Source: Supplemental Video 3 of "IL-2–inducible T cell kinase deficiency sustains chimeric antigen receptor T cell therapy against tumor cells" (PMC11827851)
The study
The authors use CRISPR-Cas9 to delete the T cell kinase ITK in human T cells carrying a CAR against CD19, and compare these with control CAR-T cells in culture and in mice bearing B cell tumors.

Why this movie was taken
It is the tumor-only control for two co-culture killing movies. MEC1 cells, a human CD19-expressing chronic lymphocytic leukemia line, are cultured without CAR-T cells and filmed on an Incucyte live-cell system for 48 h. Single panel: transmitted-light image with a red overlay. Red is the CellEvent Caspase 3/7 Red reagent, which marks apoptotic cells. The paper does not explain the broad green and reddish background tint. The printed clock runs from 0d 0h 0m to 2d 0h 0m, about 30 min per frame if evenly spaced. Scale bar 400 µm; field 1.75 x 1.29 mm. No condition is printed in the frames; it comes from the file's caption and the supplement.

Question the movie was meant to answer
Without CAR-T cells, how do MEC1 cells behave over two days, and how much caspase 3/7 signal appears, when and where?

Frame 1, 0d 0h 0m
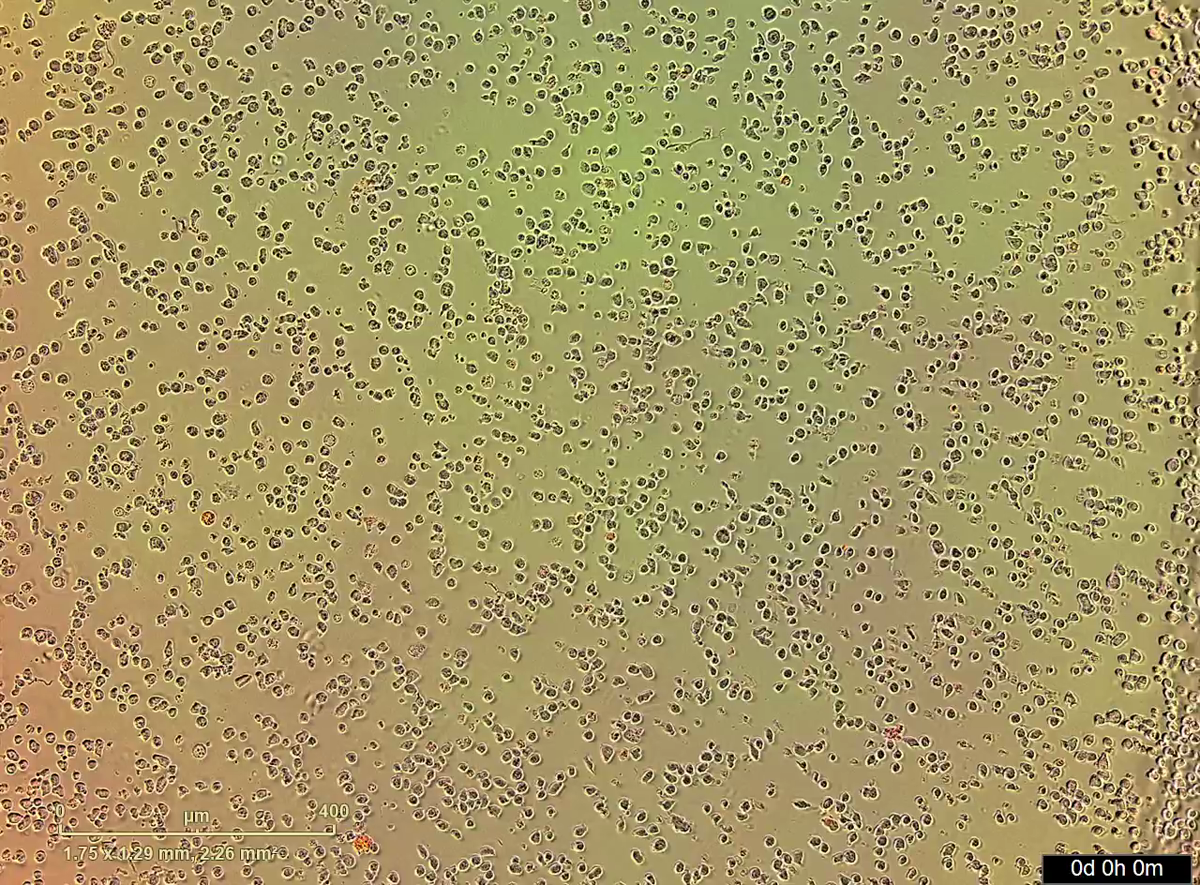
MEC1 cells are malignant B cells derived from a chronic lymphocytic leukemia that divide on their own in culture. They carry CD19, the surface protein the CAR recognises, but no CAR-T cells are present here, so any death must come from the tumor cells' own turnover, handling or culture conditions. That baseline is what the killing movies will be read against. The reporter follows the last steps of apoptosis: in reagents of this type, active caspase-3 or -7 cuts a short peptide off a dye, which can then bind DNA and fluoresce, so signal marks cells already committed to dying.

At the start, the population looks largely viable and not yet clustered. Most cells are round and intact with sharp, refractile borders, lying singly, in pairs or in short chains with open space between them. A minority are elongated or angular, suggesting some are attached or polarised. Cells crowd more densely along one side, probably where they settled near the well's edge. Caspase-3/7 signal is limited to a few scattered cells and small clumps, some beside shrunken bodies and fragments, so these deaths probably predate filming. The broad background tint does not follow cells and should not be read as caspase activity.

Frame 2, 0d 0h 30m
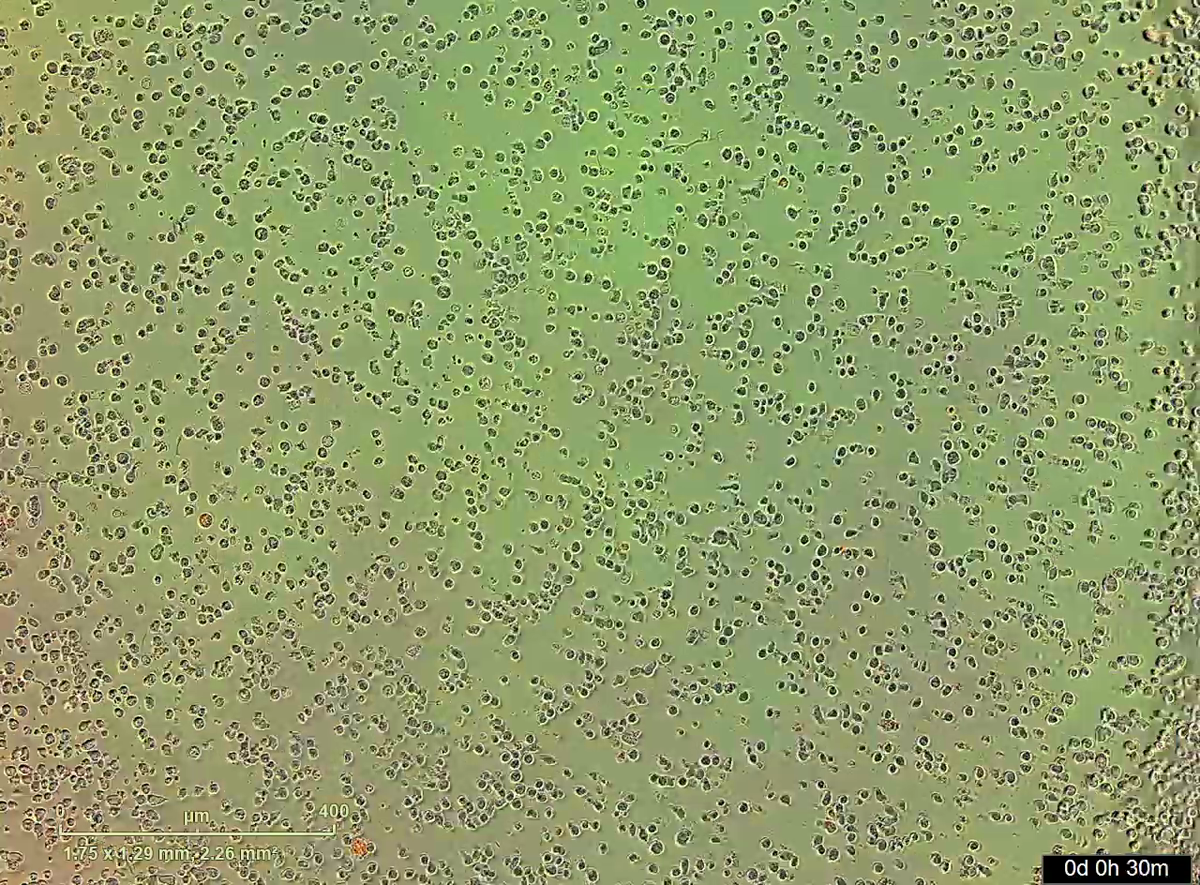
The MEC1 cells are rearranging locally rather than dying. Over half an hour many round cells have changed neighbours and small groups have loosened or re-formed, while one caspase-3/7-positive cell and several speckled or ghost-like bodies nearby have barely moved. That contrast argues against the whole layer simply drifting. It fits viable cells crawling or shifting on the plastic, although late settling or gentle currents could still carry loosely attached cells. A few cells remain elongated or trail thin processes, which supports some active motility, but single cells cannot be tracked reliably across this gap.

Caspase signal has not clearly increased. The bright cell and a small positive clump persist, as expected for a dye held on the DNA of dead cells, while some fainter patches are weaker. The background tint has also shifted, so that weakening is not evidence of recovery. Early baseline death is therefore low, with no large aggregates and no clear population growth yet.

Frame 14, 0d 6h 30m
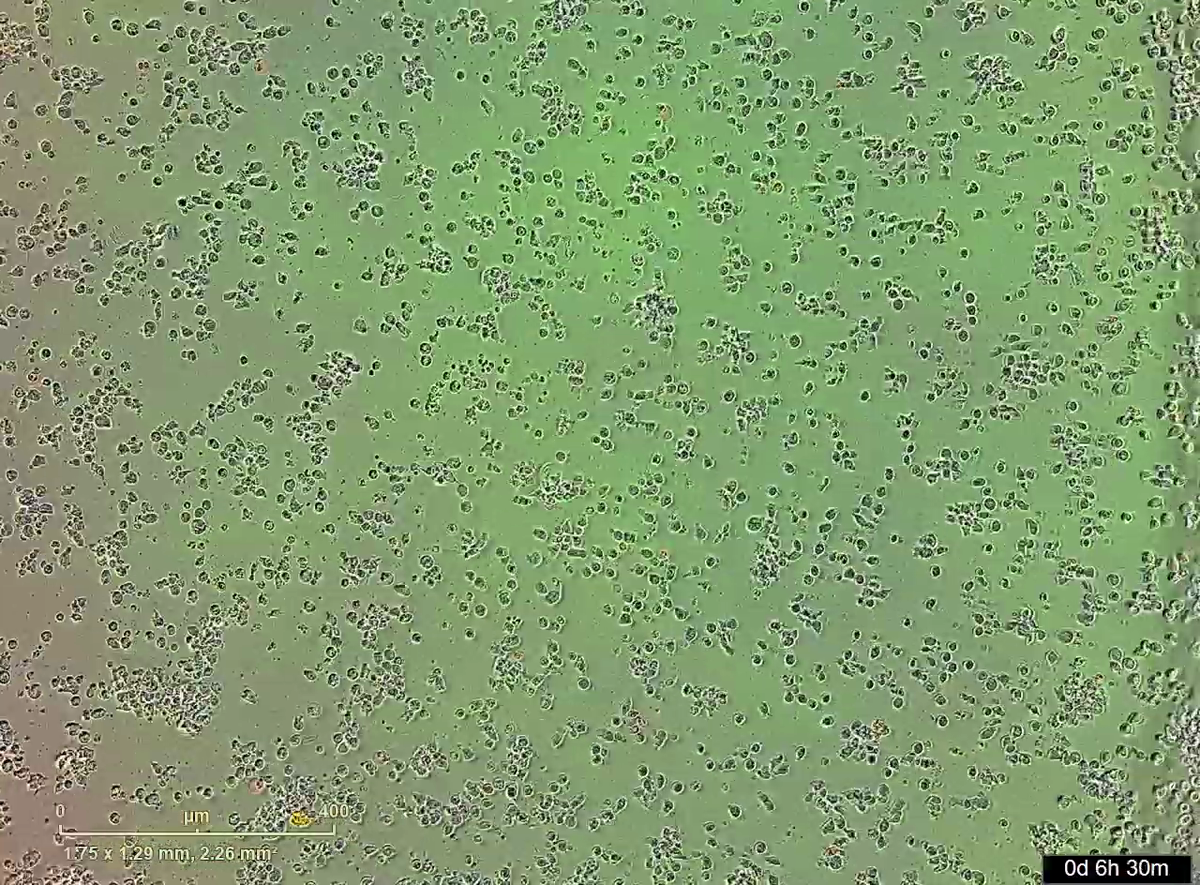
The MEC1 cells are gathering into clusters, mostly by meeting and holding on to one another rather than by dividing. Loose groups tighten over the first few hours; by about 4 to 6 h, compact multicellular aggregates are distinct, and some neighbouring groups appear to have joined. The spaces between them have widened as they draw in nearby cells, although many single cells and pairs remain. This is faster than a population doubling could explain. In a mouse B cell line, an antibody against integrin LFA-1 blocks such homotypic clustering (PMC2931690), and MEC1 cells display its ligand ICAM-1 (PMC4146575), so that link is plausible but untested here. Cell crawling probably brings cells together, with gentle currents possibly helping, but many local clusters forming across the field argue against simple sweeping to one side.

Caspase-3/7 signal remains confined to scattered cells and small clumps, and most aggregates lack it, so clustering is not a sign of widespread apoptosis. The bright clump present from the start drifts to the field border by 4 h 30 min; an hour later a similar object lies beside a cluster, and whether it is the same one is unclear. It appears to shine in a second fluorescence channel too, so it may be autofluorescent debris rather than clean caspase signal.

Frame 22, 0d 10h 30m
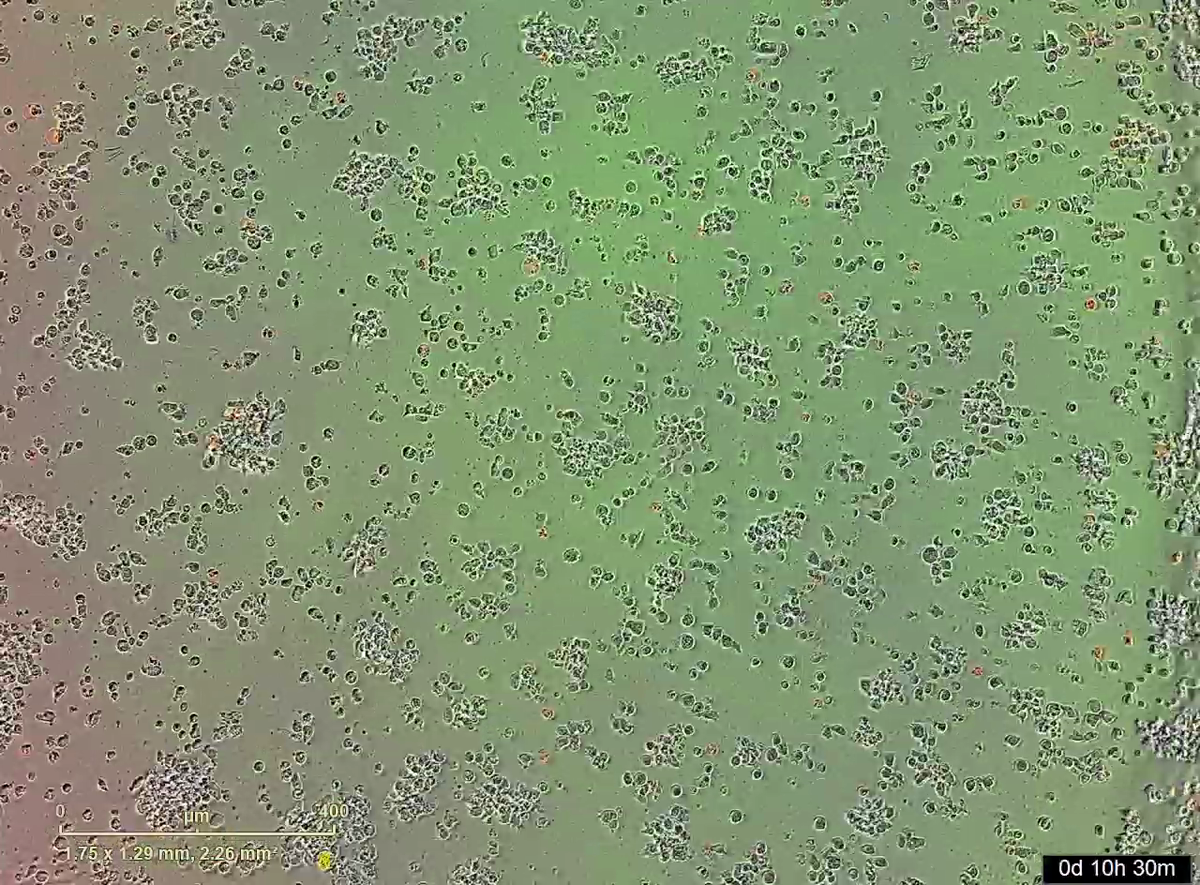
The MEC1 aggregates are now growing by merging with each other as well as by collecting single cells. In the left half of the field, a small cluster nears a larger one at about 8 h, stays joined to it as a lobe or tail through 10 h, and is drawn into one compact mass by 10 h 30 min. This slow rounding-up suggests that cells inside keep crawling and exchanging contacts, probably with adhesion and cortical tension pulling the mass together. Singles and pairs remain, but the gaps are wider. Division may add cells, but it cannot be resolved here.

Caspase-3/7-positive cells have become clearly more numerous, from almost none standing out at 6 h 30 min to about twenty bright objects by 10 h 30 min, at scattered sites both among single cells and at cluster edges. A positive cell that seems to persist from about 7 h lies near the merging mass, and signal sits on that mass by the end, so some dying cells are probably gathered in rather than killed there. With no CAR-T cells present, this looks like background turnover, perhaps from handling or culture, and most cells remain negative.

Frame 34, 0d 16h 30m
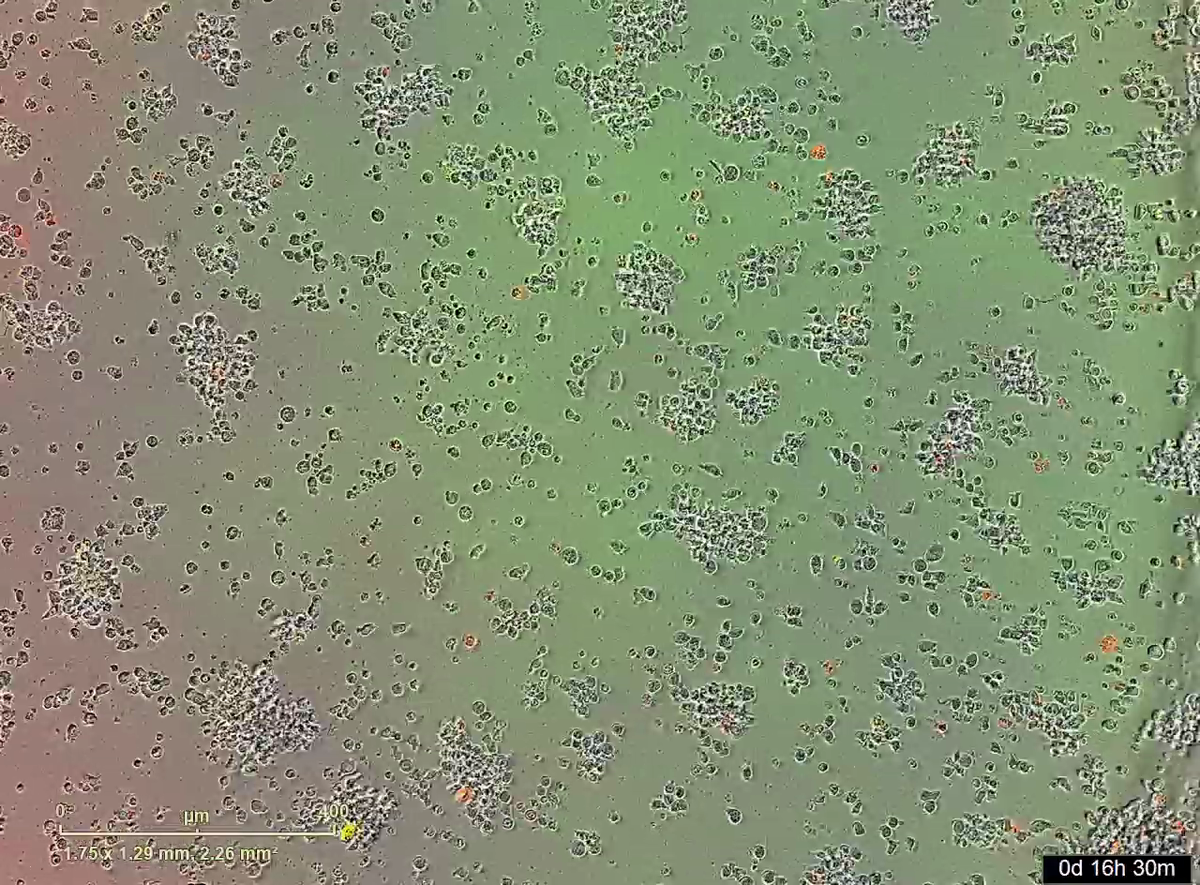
The MEC1 population is coarsening into fewer, larger aggregates, mainly because whole clusters fuse. Beside the crowded well edge, one cluster touches neighbouring cells at about 13 h 30 min, lies as a long, lobed mass at 14 h 30 min, and has rounded into one of the largest compact aggregates by 16 h 30 min. Two large clusters near the scale bar and another pair below mid-field also join in the last hour. Rounding within about two hours implies that cells exchange neighbours inside the mass, probably through crawling and adhesion. Several clusters shift the same way, so passive drift or currents may help bring them together, more than earlier notes allowed.

Caspase-3/7 signal stays scattered in single cells and small foci, without sustained spread through the fused masses. One cluster's signal brightens near 15 h 30 min, then fades, perhaps as dead cells rotate out of view or focus. Fusion therefore brings no obvious wave of death, although cells buried inside could be missed.

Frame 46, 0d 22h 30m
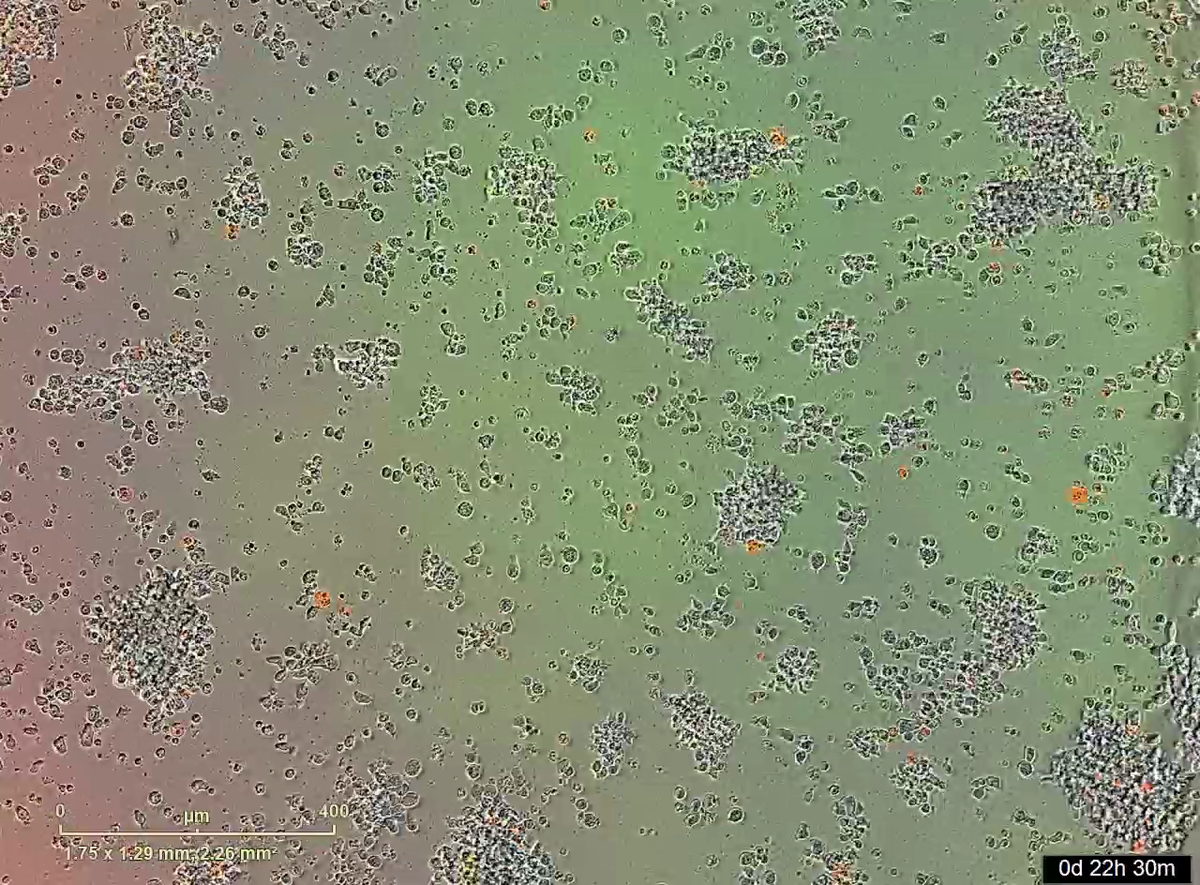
The MEC1 aggregates keep coarsening by fusion, but they behave as loose, remodelling associations rather than fixed spheres. Near the well edge, two large clusters close in by about 19 h 30 min and join by 20 h 30 min. By 22 h 30 min the mass is forked and lobed instead of rounded. In the lower left, another pair joins at about 19 h 30 min and becomes compact by 22 h 30 min. A cluster above it goes from compact to stretched out in the last hour. Cell contacts are therefore probably weak enough to be remade, with adhesion pulling masses together while crawling or currents deform them. Fusion does not always lead to quick rounding.

Caspase-3/7 signal remains a minority event. One positive focus seems to ride along with the edge-side fusion, and several small foci dot the large corner aggregate. That could be dead cells collected from outside or local death within the mass; the frames cannot distinguish them. Most cells stay negative, and many singles remain, so baseline death is still low.

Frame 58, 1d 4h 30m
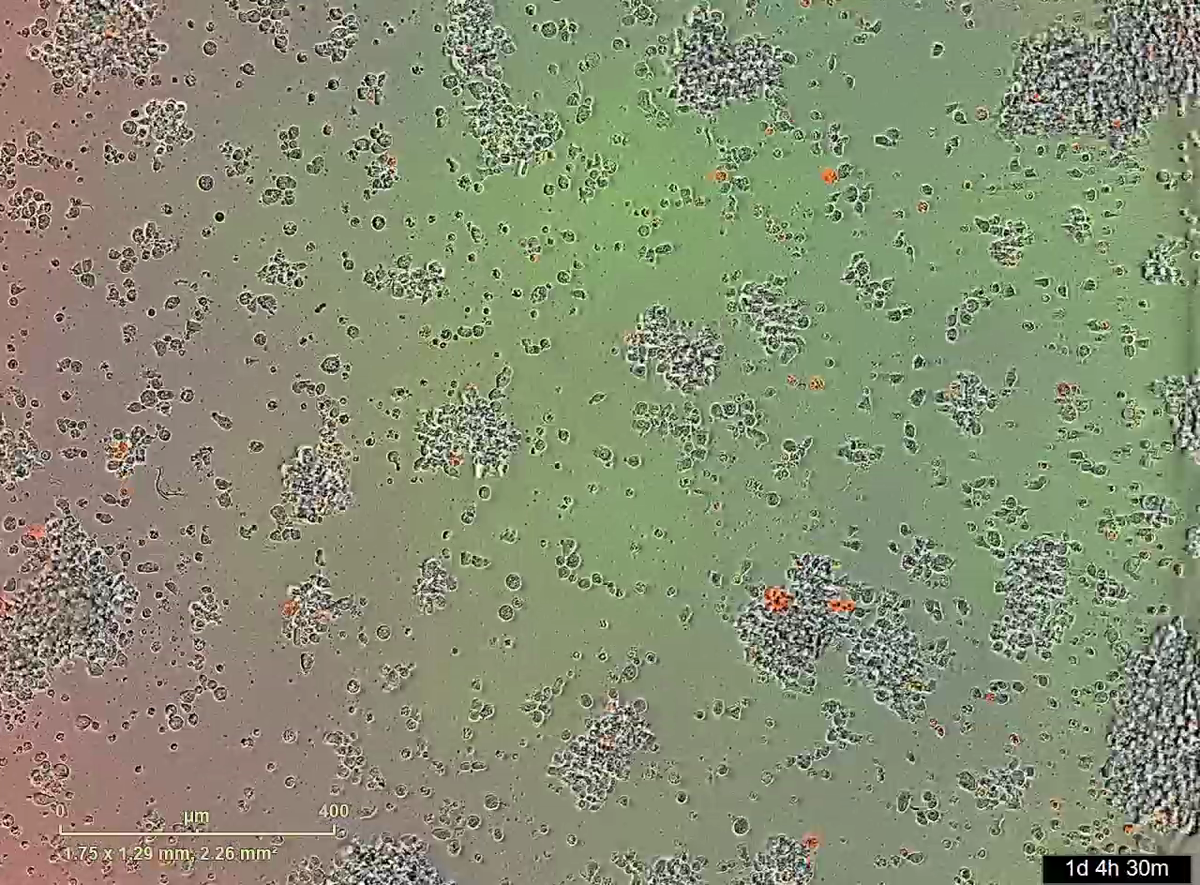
The MEC1 aggregates are still coarsening, and fused masses round up given time, while looser associations come apart. The forked mass near the well edge is compact by 23h 30m, three to four hours after its partners met. It then moves to the field corner and by 1d 4h 30m abuts another mass there. Below mid-field, several loose clusters link into a chain by about 1d 2h to 1d 3h, then part by 1d 3h 30m; too few contacts probably held them against crawling or currents. A compact cluster then travels toward one of the freed pieces and is joined to it as a lobed mass by 1d 4h 30m. Clusters take different directions, some outward and at least one inward, so uniform drift cannot explain this. Swirling currents and cell crawling probably bring them together, with adhesion and cortical tension compacting them. Division may add to their size, but growth cannot be separated from gathering.

Caspase-3/7 activity remains sparse. Two bright foci mark the newly joined mass; the compact partner already carried signal before contact, so the join need not have triggered it. The large edge-side aggregate that was dotted earlier shows fewer, perhaps because parts left view or focus. Apoptosis is therefore not spreading steadily through large aggregates, although their interiors stay hard to read.

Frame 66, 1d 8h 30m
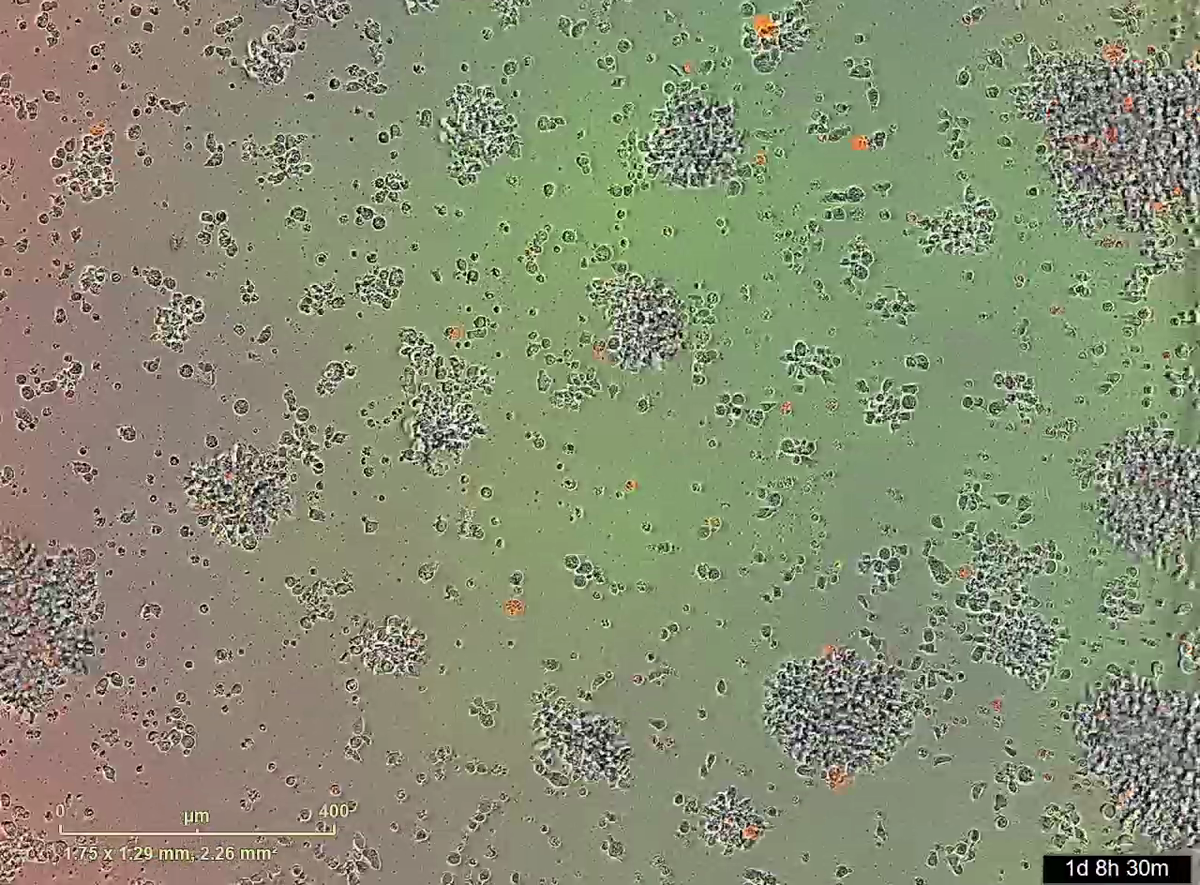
The MEC1 aggregates keep fusing, and they compact at different rates. Below mid-field, the lobed mass draws in its tail from about 1d 6h and is nearly round by 1d 8h 30m, roughly four hours after it was first seen joined. Two mid-field clusters join by 1d 6h as an elongated mass, then shorten into a compact one. The abutting masses in the upper corner have also become one. Nearby, a looser cluster instead acquires a straggling lobe, so local adhesion, crawling and currents probably still compete.

A bright caspase-3/7-positive clump shifts along the compacting mass's margin, bulges outward at 1d 6h 30m, and is no longer evident there by 1d 7h. It may have been shed as dead debris, turned under or left focus; loss of signal does not mean recovery. The corner aggregate shows more foci by 1d 8h, perhaps from local death or gathered dead cells. Most other large aggregates remain largely negative, so baseline apoptosis is still patchy.

